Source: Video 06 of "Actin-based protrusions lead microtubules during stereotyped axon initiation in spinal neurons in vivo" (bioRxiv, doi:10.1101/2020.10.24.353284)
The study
The authors film single neurons in the spinal cord of living zebrafish embryos, from about 16 hours post fertilisation, to study how and where the axon starts to form in vivo and which cell components and outside cues may be involved.

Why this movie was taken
To follow the centrosome, a microtubule organising centre, before, during and after axon initiation. One neuron in an embryo presumed wild type (no mutation or treatment is stated) is labelled by mosaic mRNA injection with a membrane marker (grey) and a centrosome marker (green; a centrin2 fusion according to the methods). The single panel is a transverse-view reconstruction from confocal z-stacks; surrounding cells may have been edited out. Open arrows mark the centrosome, closed arrows the axon tip, an asterisk the axon base. The printed clock runs from -30 to 120 min; 0 min is axon initiation, defined as the first time point with a persistent protrusion that later becomes the axon. The frame interval is not stated. Scale bar 10 µm.

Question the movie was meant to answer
Where is the centrosome relative to the site where the axon emerges, and does its position change over time?

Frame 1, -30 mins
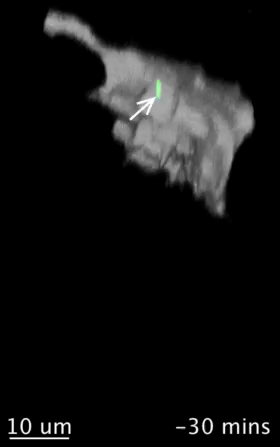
The neuron is a young spinal cord cell that has yet to grow an axon. In the zebrafish neural tube, newborn neurons first extend and withdraw long protrusions along the basal surface, usually detach from the apical surface at the midline, and then send out an axon directly from the cell body, mostly ventrally (PMC6584357). Axon outgrowth combines actin-driven protrusion at the membrane with microtubules that enter and stabilise the process. The first protrusion may not depend on microtubules, because another neuron in this study extended an actin-rich, axon-like process in nocodazole. The centrosome, a pair of centrioles with surrounding material, can nucleate and anchor microtubules. In culture the neurite nearest it usually becomes the axon, but in zebrafish retinal ganglion cells it does not predict the axon site (PMC1636330). This movie tests whether it sits at or moves to that site in a spinal neuron.

Thirty minutes before initiation, the cell is already polarised in shape: a broad body about 25 µm across carries one blunt process about 10 µm long, possibly an apical process, though the midline is not marked. The opposite end tapers to a point, and the edge between is ragged, probably with short, exploratory protrusions. The centrin-labelled centrosome lies within the body, nearer the process than the tapered end; its rod shape probably reflects axial blur. No axon is marked yet.

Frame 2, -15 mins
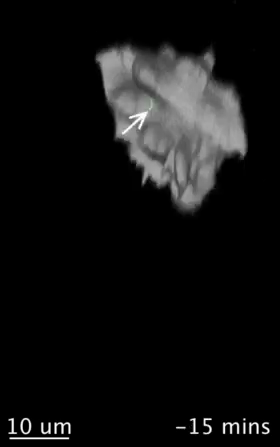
The neuron has lost its single blunt process and become a more compact cell. That process, about 10 µm long, is no longer visible, leaving only a broad corner on that side. If it was pulled in, it shortened by at least about 0.7 µm/min on average, a plausible pace for actomyosin-driven retraction. If it was an apical process, this would fit a newborn neuron withdrawing from the midline before making an axon, though severing or loss from the reconstruction could look the same.

The opposite side is also being remodelled: the former pointed end is now a blunter lobe, and fine spikes persist along the ragged edge, probably actin-rich protrusions that are still exploratory. The centrosome remains in the body, on the side where the process was, about 3 µm from its earlier position, though the change in cell shape may account for some of this. Its fainter centrin signal is probably due to overlying membrane or depth. No axon is marked yet.

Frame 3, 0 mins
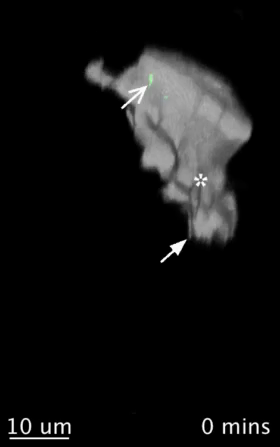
The neuron now starts its axon from the blunt lobe opposite its former process. This lobe has advanced about 5 µm in 15 minutes (roughly 0.35 µm/min) into a protrusion about 10 µm long from marked base to tip. It is still broad, about 8 µm across, with a ragged leading edge like an early growth cone, probably pushed forward by actin assembly before microtubules consolidate a narrow shaft.

The centrosome is not at this site. The centrin signal lies about 19 µm from the axon base, in the far part of the body, and has shifted about 4 µm away from it, though cell reshaping may contribute. Proximity to the centrosome therefore does not seem needed for initiation here, although its microtubules could still reach the axon. A faint second centrin spot may be the other centriole or background.

A short, knobbed process now projects on the centrosome's side, so the earlier retraction was either incomplete or followed by regrowth.

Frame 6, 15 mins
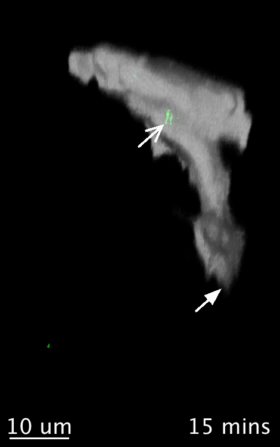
The axon is now a distinct process, with a shaft about 5 µm wide leading to a broader growth cone with a ragged edge. Its tip has advanced about 8 µm in 15 minutes (roughly 0.5 µm/min), somewhat faster than before initiation. Behind the growth cone the sides have drawn in while the front stays spread, probably through reorganised actin. Microtubule bundling could contribute, but neither polymer is labelled, and in another neuron of this study the plus-end marker EB3 stayed mostly in the cell body at this stage. Several lobes along the neighbouring ragged edge are gone, so the neuron is concentrating protrusion in the axon. The opposite process has thickened and reaches about 3 µm farther, so it is not simply withdrawing.

The centrosome has moved about 7 µm toward the axon side, to about 12 µm from the previously marked base. Because this follows initiation, the centrosome did not lead it; microtubule or nuclear forces may have moved it, or body reshaping carried it. Its centrin signal is now two adjacent streaks, probably paired centrioles. Similar specks elsewhere, one outside the cell, make the earlier faint second spot more likely background.

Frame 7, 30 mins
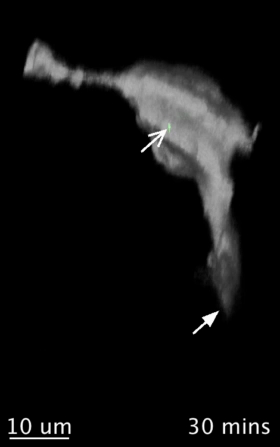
The neuron is now extending at both ends while its body rounds up. The axon tip has advanced about 4 to 5 µm (roughly 0.3 µm/min), slower than before. Its growth cone has narrowed from about 8 to 5 µm and now tapers, perhaps because lateral actin protrusions have collapsed, though turning in depth could also narrow it. The broad corner beside the axon has shrunk to a thin spike, but a rounded lobe has grown on the other flank, so protrusion is not confined to the axon.

The opposite process reaches about 7 to 8 µm farther, with a thin neck and a flared end. The flare resembles an apical endfoot, which would weaken the earlier suggestion of apical withdrawal. However, zebrafish spinal neurons usually detach apically before the axon forms (PMC6584357), and this process was short or unseen around initiation, so a newly extended, transient protrusion is at least as likely. A thin neck missed in earlier reconstructions remains possible.

The centrosome has moved less than 2 µm and stays in the body, roughly 10 µm from the axon base, so the axon elongates without it entering. Its paired streaks are now one small spot, probably through overlap or dimmer signal.

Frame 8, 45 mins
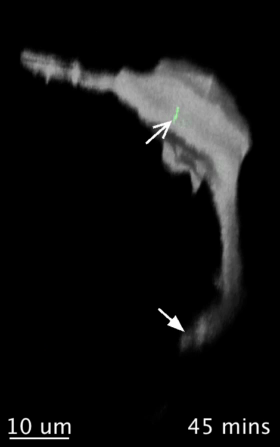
The axon is now steering as well as elongating. Its shaft still runs away from the body, but the growth cone has turned sharply, and its tip lies about 9 to 10 µm from its previous position (roughly 0.6 µm/min, faster than in the last interval). It bends toward the side where the opposite process points. If that side is medial, the axon is heading toward the midline, as commissural axons do in the ventral spinal cord. Netrin from the floor plate, from neural progenitors or from both helps guide those axons in other vertebrates (PMC6739980); neither cue nor floor plate is visible here.

Behind it, the shaft has thinned from about 4.5 to 3 µm, perhaps as microtubules bundle. The spike beside the axon base is gone, while the flank lobe has grown a pointed projection. The opposite process keeps its reach but loses its flared end, so a stable apical endfoot looks less certain.

The centrosome stays in the body, shifting only about 2 µm and not toward the axon, so neither rapid growth nor turning requires it to follow.

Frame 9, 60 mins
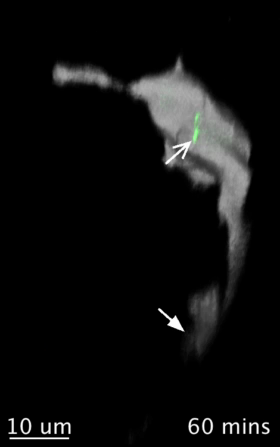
The axon has paused while the cell body draws in toward it. The growth cone shows little or no net advance after its roughly 0.6 µm/min run, but has spread into a lobe about 5 µm across that folds back beside the shaft. In other systems, growth cones often stall and widen where they sample guidance cues. That could be happening here, but growth in irregular pulses is also normal for commissural axons in chick (PMC8248161), and the tip is dim, so growth in depth could be hidden. The distal shaft has thinned, while its proximal part has thickened to about 5 µm.

The body's edge on the opposite process's side has moved about 3 µm toward the axon, while its axon-side edge has stayed in place, so the body has become more compact. The tip of the opposite process has come in by about 5 µm, leaving a barely visible neck next to the body. Only part of this need be retraction, since the process's root moved the same way; severing is possible but not shown. The flank lobe has lost its point, and a small new spike sits on the body's far edge, so these protrusions remain transient.

The centrosome has shifted about 4 µm toward the axon, little more than the moving edge, so it was probably mostly carried along. The centrin signal is longer and brighter, perhaps because the centrioles are better resolved.

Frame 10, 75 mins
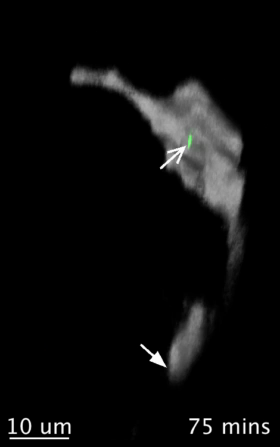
The axon is advancing again after its pause, while the cell body elongates between its two processes. The growth cone tip has moved about 6 to 7 µm (roughly 0.45 µm/min), continuing toward the side where the opposite process points. Its folded lobe is now an elongated club aligned with travel, as if protrusion has become concentrated in one direction, so the pause was temporary. The faint shaft behind it probably reflects thinness or depth rather than a break.

The wide proximal shaft has merged with the body, so the boundary between body and axon lies about 5 µm farther along and narrows abruptly, probably because cytoplasm has moved into the axon's base. The opposite process has retracted another 3 µm, but its neck is thicker and plainly continuous with the body, so severing can be ruled out. The far-edge spike has gone, replaced by a rounded lobe.

The centrosome has shifted only about 2 µm and lies about 14 to 15 µm from the thin shaft's start. The axon therefore resumed growth without the centrosome entering its base. The shorter centrin streak probably reflects centriole overlap or orientation.

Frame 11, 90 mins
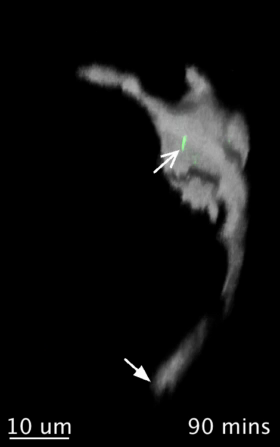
The axon keeps growing toward the presumed midline, but more slowly, while the cell body puts out new protrusions. The axon tip has advanced about 3.5 µm (roughly 0.25 µm/min, about half the last rate). Its growth cone has narrowed from about 5 to 3.5 µm and ends in a slightly frayed tip, probably filopodia. More of the shaft behind it is now visible, consistent with one continuous axon.

On the body, the rounded lobe on the far edge has sharpened into a finger about 4 µm long, and the ragged flank has grown a small spike beside the axon base. A cleft now separates this flank from the proximal shaft, giving the axon a clearer origin. The fingers could be early dendrites, but earlier ones vanished within 15 to 30 minutes. The opposite process has barely shortened, so its retraction has slowed.

The centrosome has moved only about 1 µm, slightly away from the axon, and remains deep in the body. The faint extra centrin specks are probably background.

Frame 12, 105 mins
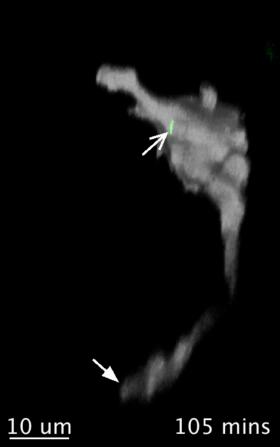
The axon keeps growing toward the presumed midline while the centrosome moves the other way. The axon tip has advanced about 5 to 6 µm (roughly 0.35 µm/min), a little faster than before, and its narrow growth cone now carries several lobes, probably renewed actin-driven protrusion along its sides. The gap in the faint shaft probably still reflects thinness or depth.

The centrosome has shifted about 3 to 4 µm to the base of the opposite process, now close to 20 µm from the thin shaft's start. The nearby body edge did not move with it by the same amount, so passive carrying is less convincing here; microtubule-based pulling is possible, as is reshaping in depth. Either way, axon growth continues as the centrosome moves away.

The opposite process has retracted again by about 3 µm, ending in a thicker club, with a small side projection near its base. The far-edge finger has shrunk to a knob and the spike beside the axon base is gone, which weakens the early-dendrite idea.

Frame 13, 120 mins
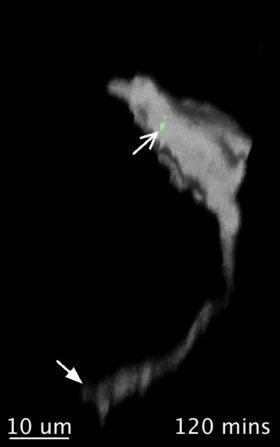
The axon is still advancing toward the presumed midline, with the centrosome at the opposite end of the cell body. The tip has moved about 6 µm (roughly 0.4 µm/min), and the growth cone has extended a thin side spike about 5 µm long, probably a filopodium sampling another direction. The shaft is now nearly continuous, which supports thinness or depth as the cause of its earlier gap.

The opposite process has shortened by another 2 to 3 µm to a small nub, while its neck has widened and merged with the body, probably as it is absorbed. The far-edge knob has gone, so it was not a stable dendrite.

The centrosome has shifted less than 2 µm, farther into that widened base and about as far as the neighbouring body edge, so it may simply have been carried. It now lies about 20 µm from the thin shaft. Its two centrin spots may be separated centrioles. In this neuron, the centrosome began far from the axon site, approached only after initiation, then moved back, so neither initiation nor elongation required it at the axon base.

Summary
A newborn neuron breaks symmetry by concentrating protrusion at one site, probably through actin, and microtubules probably consolidate that site only later. Neither polymer is labelled here, but in companion movies of other neurons F-actin gathers at the future axon site before initiation, and the microtubule plus-end marker EB3 becomes enriched in the growth cone only at about 50 to 60 min. At -30 min, this spinal cord neuron had a blunt, possibly apical process and an opposite tapered end. The process was not visible at -15 min. At 0 min, the blunter lobe at the tapered end became the axon, while a short process was again visible opposite. By 15 min, the axon had a shaft and broad growth cone. By 45 min, it had thinned and turned toward the side where the opposite process pointed, perhaps the midline. It paused near 60 min with a spread growth cone, then resumed at about 0.25 to 0.45 µm/min until 120 min. The opposite process was long at 30 to 45 min, then shortened to a nub as its neck merged with the body. It may be an apical process or a transient protrusion. The centrosome stayed in the cell body, approaching the axon side after initiation and later moving away.

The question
The centrosome was not at the axon site when the axon emerged: at 0 min it lay about 19 µm from the marked base. Its position did change. It came to about 12 µm by 15 min and roughly 10 µm by 30 min, but moved to the base of the opposite process by 105 to 120 min, about 20 µm from the thin shaft. The movie answers clearly for this neuron at initiation, and partly for movement, because the body and apparent axon base also shifted. It cannot exclude an earlier visit before -30 min, brief visits between frames, or an influence through long microtubules. A second neuron, in the companion laminin movie, also has its centrosome in the body away from the axon base at 0 min. Two cells agree but cannot establish the rule.

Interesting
1. The future axon site was already the tapered end at -30 min, so polarity may precede the defined initiation. I am moderately sure of the location, less of its meaning. The companion movie with F-actin at the future site before initiation supports it. Filming from the neuron's birth, then locally inhibiting actin at that end, would test it.

2. The opposite process was already shortening by 60 to 75 min, before the centrosome's main move to its base at 105 min. In zebrafish retinal ganglion cells the centrosome stays at the tip of the retracting apical process (PMC1636330), but here it lay in the body throughout. Retraction might therefore come first and draw the centrosome back, or the two may be unrelated. I am fairly sure of the order and unsure of the link, or that the process is apical. An apical marker, myosin inhibition and laser ablation of the centrosome would test it.

3. The growth cone turned by 45 min, then stalled and widened at 60 min before continuing the same way. This could be guidance cue sampling, or the irregular pulses seen in chick commissural axons (PMC8248161). I am fairly sure of the turn and less sure of the pause, because depth could hide growth. A floor plate reporter, faster frames and loss of netrin receptors would test it.

